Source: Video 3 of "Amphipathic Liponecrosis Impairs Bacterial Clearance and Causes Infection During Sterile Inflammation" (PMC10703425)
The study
The authors ask how fatty acids not bound to their carrier albumin, as released from fat during acute pancreatitis, affect immune cells. They use patient samples, rodents, cultured macrophages and artificial membranes.

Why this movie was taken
It is one of three matching live recordings of J774A.1 cells (mouse macrophage line), each with a different coumarin-tagged fatty acid; this one is oleic acid (OA). Cells are loaded with the mitochondrial dye JC-1: red is its polymeric baseline state, green its monomeric state, seen when mitochondria depolarize. OA-coumarin (white) is added after a 30 s baseline. Albumin with an Alexa 647 tracer (purple) is added later, after about 4 min of recording according to the legend. On-screen labels name what has been added ("OA-Coumarin", "Alb"). Single panel; images every 30 s; printed clock 00:00 to 07:00, read as min:s. Scale bar 10 µm. The OA dose is not given in the legend.

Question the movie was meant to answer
Does the tagged oleic acid enter the cells and where does its signal lie, and does the JC-1 or OA signal change after each addition?

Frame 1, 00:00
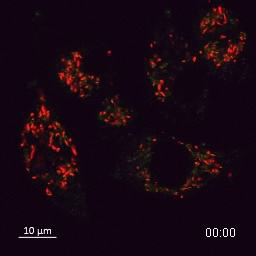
These mouse macrophages are at rest, with their mitochondria polarized. The respiratory chain pumps protons out of the mitochondrial matrix, and the resulting voltage, negative inside, drives ATP synthesis and also draws in the cationic dye JC-1. Where enough dye accumulates it forms polymers, and polymer signal dominates here, in short rods and grains crowded around dark, dye-free areas that are probably nuclei. One of these is clearly ringed by mitochondria in the large lower cell. The cell at the left has longer, brighter rods, whereas others show finer grains mixed with faint monomer signal. The cells may therefore differ in potential at the start, although dye loading and focal depth could also cause this, so each cell is best compared with itself.

No coumarin or albumin signal is visible, as expected before either addition. Oleic acid is a normal fuel and membrane building block, usually carried on albumin, which keeps its free concentration low. Unbound, it can partition into membranes and cross them; in other systems, excess fatty acid carries protons across the inner mitochondrial membrane or impairs respiration, lowering the potential. The experiment asks whether OA enters and where it goes, whether JC-1 shifts toward monomer, and whether albumin, by binding OA, changes either signal.

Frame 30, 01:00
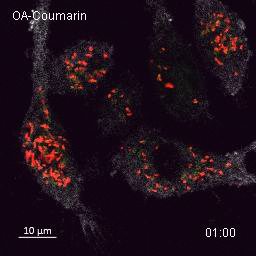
Oleic acid has reached the macrophages within at most 30 s of addition, fast enough for direct partitioning into lipid membranes, though carrier-assisted uptake is not excluded. The coumarin signal fills cell bodies and the long processes at the left and lower right, while the medium stays dark. It is diffuse and grainy, with brighter spots at some cell edges, perhaps OA clusters on the surface membrane. The nuclear area of the large lower cell is dimmer, which supports the earlier nuclear reading and suggests OA lies mainly in the cytoplasm and its membranes. No selective mitochondrial enrichment is evident. Uptake looks uneven, weakest in the two central cells.

Most mitochondria still hold JC-1 polymer, so there is no general depolarization yet. The central cells show fewer polymer grains, and the upper one has a faint monomer haze, possibly early loss of potential. However, mitochondria were rearranged in every cell after a steady baseline, so a focus shift at addition could explain this.

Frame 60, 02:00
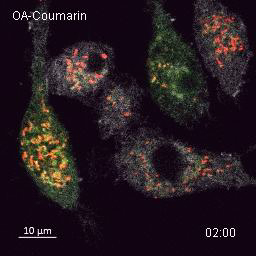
Two macrophages are now losing mitochondrial potential, one slightly ahead of the other. As the inner membrane voltage falls, JC-1 polymers come apart and dye leaks into the cytosol as monomer. In the upper central cell most of the monomer rise is complete by 01:30, and only a few polymer grains remain by 02:00. This favours early depolarization over a focus shift as the reading of its haze at 01:00. The left cell is already gaining monomer at 01:30 and by 02:00 has gained more than any neighbour, but its mitochondria still hold much polymer, suggesting partial depolarization.

The other cells keep mainly polymer. OA keeps accumulating, most of all in the upper left and small central cells, where monomer barely changes. It spares the sharply dark nuclei and is about 1.3 to 1.8 times stronger where mitochondria crowd than in the rest of the cytoplasm. Mitochondria may therefore hold OA, but other perinuclear membranes or a thicker cell body could also explain this. Bulk OA signal does not predict the response, since the first cell to depolarize has the least. OA may be carrying protons inward or impairing respiration, with cells differing in reserve; JC-1 cannot tell these apart.

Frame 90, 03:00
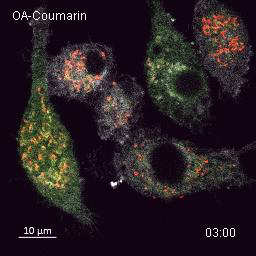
Depolarization deepens in the two macrophages already affected but stays uneven across the group. In the left cell, the polymer-bearing mitochondria change from bright rods at 02:00 to smaller, dimmer grains at 03:00, while monomer fills the cytoplasm and levels off by 02:30, so a partial fall in potential is becoming a large one. The rods may also be fragmenting, though lost polymer alone would make them look shorter. The upper central cell has almost no polymer left, and monomer now surrounds its nucleus, where OA is gathering too. The large lower cell loses polymer grains from its process and gains faint monomer signal, continuing a slow shift that suggests an early response. The upper right cell still holds strong polymer, so whole-field bleaching or dye loss is an unlikely cause.

OA stays out of nuclei and remains strongest in the perinuclear cytoplasm where mitochondria crowd, most clearly in the upper left cell. This allows for OA in mitochondrial membranes but does not separate them from neighbouring ones. Bright OA clumps appear beside the lower cell by 02:30, probably aggregated fatty acid at or near its surface, suggesting that some OA remains outside the cells.

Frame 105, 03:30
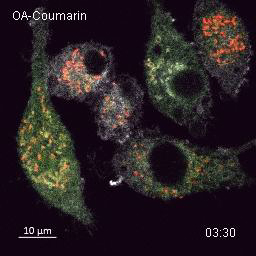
The large lower macrophage now clearly joins the depolarizing cells, which supports the early response suspected at 03:00. The polymer cluster between its nucleus and process has faded to a few weak grains, while monomer signal has strengthened around the nucleus and into the process. Some polymer grains persist along its lower edge, so its mitochondria are probably losing potential unevenly. Its OA signal has not risen since 02:00, so the loss does not track a new surge of uptake.

The upper right cell may be starting too: its polymer stays strong, but monomer rises around its mitochondria. The two earlier responders change little. The left cell keeps small, mixed-signal grains in a monomer-filled cytoplasm, suggesting that some potential remains, and the upper central cell was already nearly empty of polymer. The upper left and small central cells keep polymer with little monomer although they hold the most OA. This staggered loss fits cells crossing a threshold at different times, perhaps because their respiratory reserve differs.

OA remains cytoplasmic and excluded from nuclei, and the bright clump beside the lower cell persists. Albumin is not yet present, so these changes belong to the OA phase.

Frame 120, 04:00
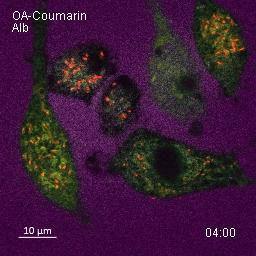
Albumin is now drawing oleic acid out of the macrophages. Within 30 s of albumin filling the medium, coumarin signal falls by at least half to three quarters in five of the six cells and the clump beside the lower cell is gone. A faint coumarin haze, absent at 03:30, lies in the medium between the cells and thins away from them, as expected if OA is leaving on albumin, although albumin may also brighten tagged OA already outside. Most cells exclude albumin, so it probably binds OA as it leaves the surface membrane and pulls more out of the cytoplasm. Such rapid loss suggests much of the OA was still exchangeable. Some remains in the upper left and small central cells.

Mitochondrial potential has not yet recovered and is still falling in places. In the upper right cell polymer dims while monomer spreads through the cytoplasm, a new depolarization continuing the rise begun at 03:30. The lower cell also shifts further toward monomer, and the left cell keeps small polymer grains amid monomer.

The upper central cell, first to depolarize, loses its perinuclear structure rich in monomer and OA and gains a haze resembling the albumin tracer, though little tracer is in its nuclear area. Its membrane may have become leaky, but focus shifted at addition, so this is uncertain.

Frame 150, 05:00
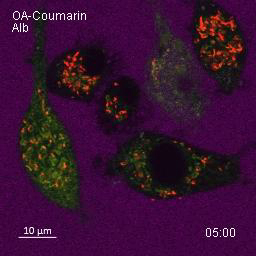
Some macrophages are rebuilding mitochondrial potential now that albumin has removed most of the oleic acid. In the upper right cell, polymer rods return strongly by 04:30 and brighten further by 05:00 while the monomer haze fades, so its depolarization at 04:00 was brief and reversible. The large lower cell follows more slowly, regaining polymer grains around its nucleus as monomer recedes, but is still short of its starting balance. Proton pumping is probably outpacing the leak again, drawing dye back into the matrix. Albumin might also strip monomer. Focus is drifting, but in the same direction as before albumin, when polymer fell in the lower cell, so drift alone does not explain the reversal.

The left cell stays filled with monomer around small polymer grains, so recovery is not general. The upper left and small central cells lose their remaining OA and keep bright polymer.

In the upper central cell, tracer now builds up in the nuclear area step by step, from little at 04:00 to roughly a third to half of the medium level at 05:00, which favours slow entry through a leaky membrane. A few polymer-bearing grains brighten along one edge, and overlap with medium above or below a thin cell remains possible.

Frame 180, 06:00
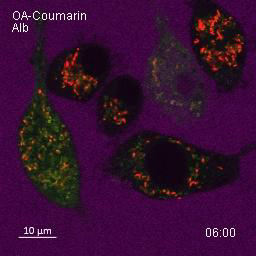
The large lower macrophage continues to regain mitochondrial potential. Monomer recedes from its cytoplasm between 05:00 and 06:00, while brighter polymer grains and short rods line up around the nucleus, bringing its balance of polymer to monomer back to about the starting level, as expected if proton pumping is again exceeding the leak. The left cell does not follow. Its monomer haze thins, but its polymer grains dim in proportion and remain small and mixed, so dye is probably leaving the cell or bleaching without repolarization. The upper right and upper left cells keep strong polymer.

The upper central cell does not recover. Albumin tracer persists throughout its interior and climbs further in the nuclear area, to more than half of the medium level, while neighbours in the same plane still exclude it, strengthening the case for a leaky surface membrane. Its monomer haze fades further, probably as dye escapes. The few polymer-bearing grains along one edge persist, so some mitochondria may retain potential, or dye aggregates may simply be left behind. Pale spots near its lower margin could be residual OA or overlapping dyes.

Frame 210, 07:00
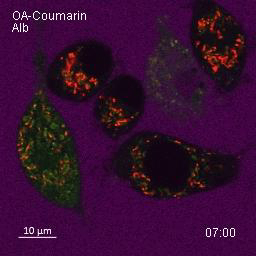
The upper central macrophage loses what looked like its last polarized mitochondria. Its polymer-bearing grains along one edge dim by 06:30 and are nearly gone at 07:00, and tracer in its nuclear area reaches about three quarters of the level in the medium. This weakens the 06:00 suggestion that some potential was retained and fits a cell with a leaky surface membrane that is probably dying. Focus drifts in this minute, but neighbouring cells keep bright polymer and still exclude albumin.

The left cell still shows no recovery. Polymer-bearing grains along its outer edges look slightly longer, but the plane is moving to a level where a dark, probably nuclear, centre shows, and both polymer and monomer signal keep falling together. Its mitochondria therefore probably remain largely depolarized. The large lower cell holds its regained perinuclear polymer with little monomer. The small central cell shows more polymer rods, perhaps only because of the focus change.

OA signal does not return. Removing OA thus coincides with recovery in some cells, the left cell stays depolarized for the three minutes recorded, and the earliest to depolarize appears to have passed a point of no return.

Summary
Macrophage mitochondria pump protons to maintain an inner-membrane voltage that concentrates JC-1 as polymer, and all six cells start this way (00:00). OA enters within 30 s of addition (01:00) and spreads through the cytoplasm and processes but not the nuclei, strongest where mitochondria crowd. Potential then falls cell by cell: the upper central cell (mostly by 01:30), the left cell (01:30 to 03:00), the large lower cell (gradually, clear by 03:30) and, briefly, the upper right cell (monomer rising at 03:30, polymer dimming at 04:00). The upper left and small central cells, which gain the most OA, keep mainly polymer. Proton carriage by OA or impaired respiration could be the cause; JC-1 cannot separate them. In artificial membranes, long-chain fatty acids let the carrier ANT1 conduct protons (PMC7958136).

Albumin, in the medium by 04:00, probably binds OA outside and draws it out: coumarin signal falls by half to three quarters within 30 s in five cells, with a transient haze between cells, and little remains by 05:00. Polymer returns in the upper right cell (04:30 to 05:00) and more slowly in the large lower cell (04:30 to 06:00). The left cell does not recover: polymer and monomer fade together to 07:00. The upper central cell gradually admits albumin and loses its remaining polymer by 07:00, so it is probably dying.

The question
The movie answers most of it. Uptake is clear: OA signal lies inside all the cells, cytoplasmic, outside nuclei, and about 1.1 to 2 times stronger in mitochondria-rich cytoplasm than elsewhere (01:30 to 03:30). That fits OA in mitochondria but does not distinguish them from other perinuclear membranes or greater cell thickness. JC-1 shifts toward monomer after OA in three of six cells by 03:30 and in a fourth at 04:00, just as albumin arrives. After albumin, OA signal falls sharply (04:00, 05:00), and JC-1 shifts back toward polymer clearly in two of these four (05:00, 06:00). Focus drifts in one direction while polymer first falls and then returns, so drift alone does not explain the reversal. The matching recordings support a fatty-acid effect: with linoleic acid every cell measured gains monomer, with palmitic acid little changes in most. In endothelial cells, albumin likewise reversed linoleic acid uptake and depolarization (PMC9045865). Cause remains less secure here: one field, focus shifts at both additions, and no vehicle or albumin-alone control. Coumarin reports the tag, which may not behave exactly like native OA.

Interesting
1. Sensitivity differs among neighbours and does not follow bulk OA: the first cell to depolarize had the least early signal, and the two with most OA barely shifted. Respiratory reserve may set a threshold. I am fairly sure of the heterogeneity, less of the cause. Test: measure potential and OA in many cells, with or without a low dose of uncoupler or respiratory inhibitor.

2. The earliest depolarizer later admits albumin, its nuclear area filling from at most a fifth of the medium level at 04:00 to about three quarters at 07:00, suggesting a leaky surface membrane. A cell in the linoleic acid recording behaves alike. Tracer was absent before 04:00, so the leak could precede albumin. I am fairly sure of the leak, unsure of its timing. Test: include a membrane-impermeant DNA dye from the start, and add labelled albumin without OA.

3. In the left cell, long rods become short grains, some ring-like at 05:00. Mitochondria may fragment or curl as potential falls, as uncouplers cause in other cells. The slightly longer grains at 07:00 appear as the focal plane moves, so they are weak evidence of reversal. I am unsure, because polymer loss and focus alter apparent shape. Test: image a potential-independent matrix marker in three dimensions, with and without fission inhibition.

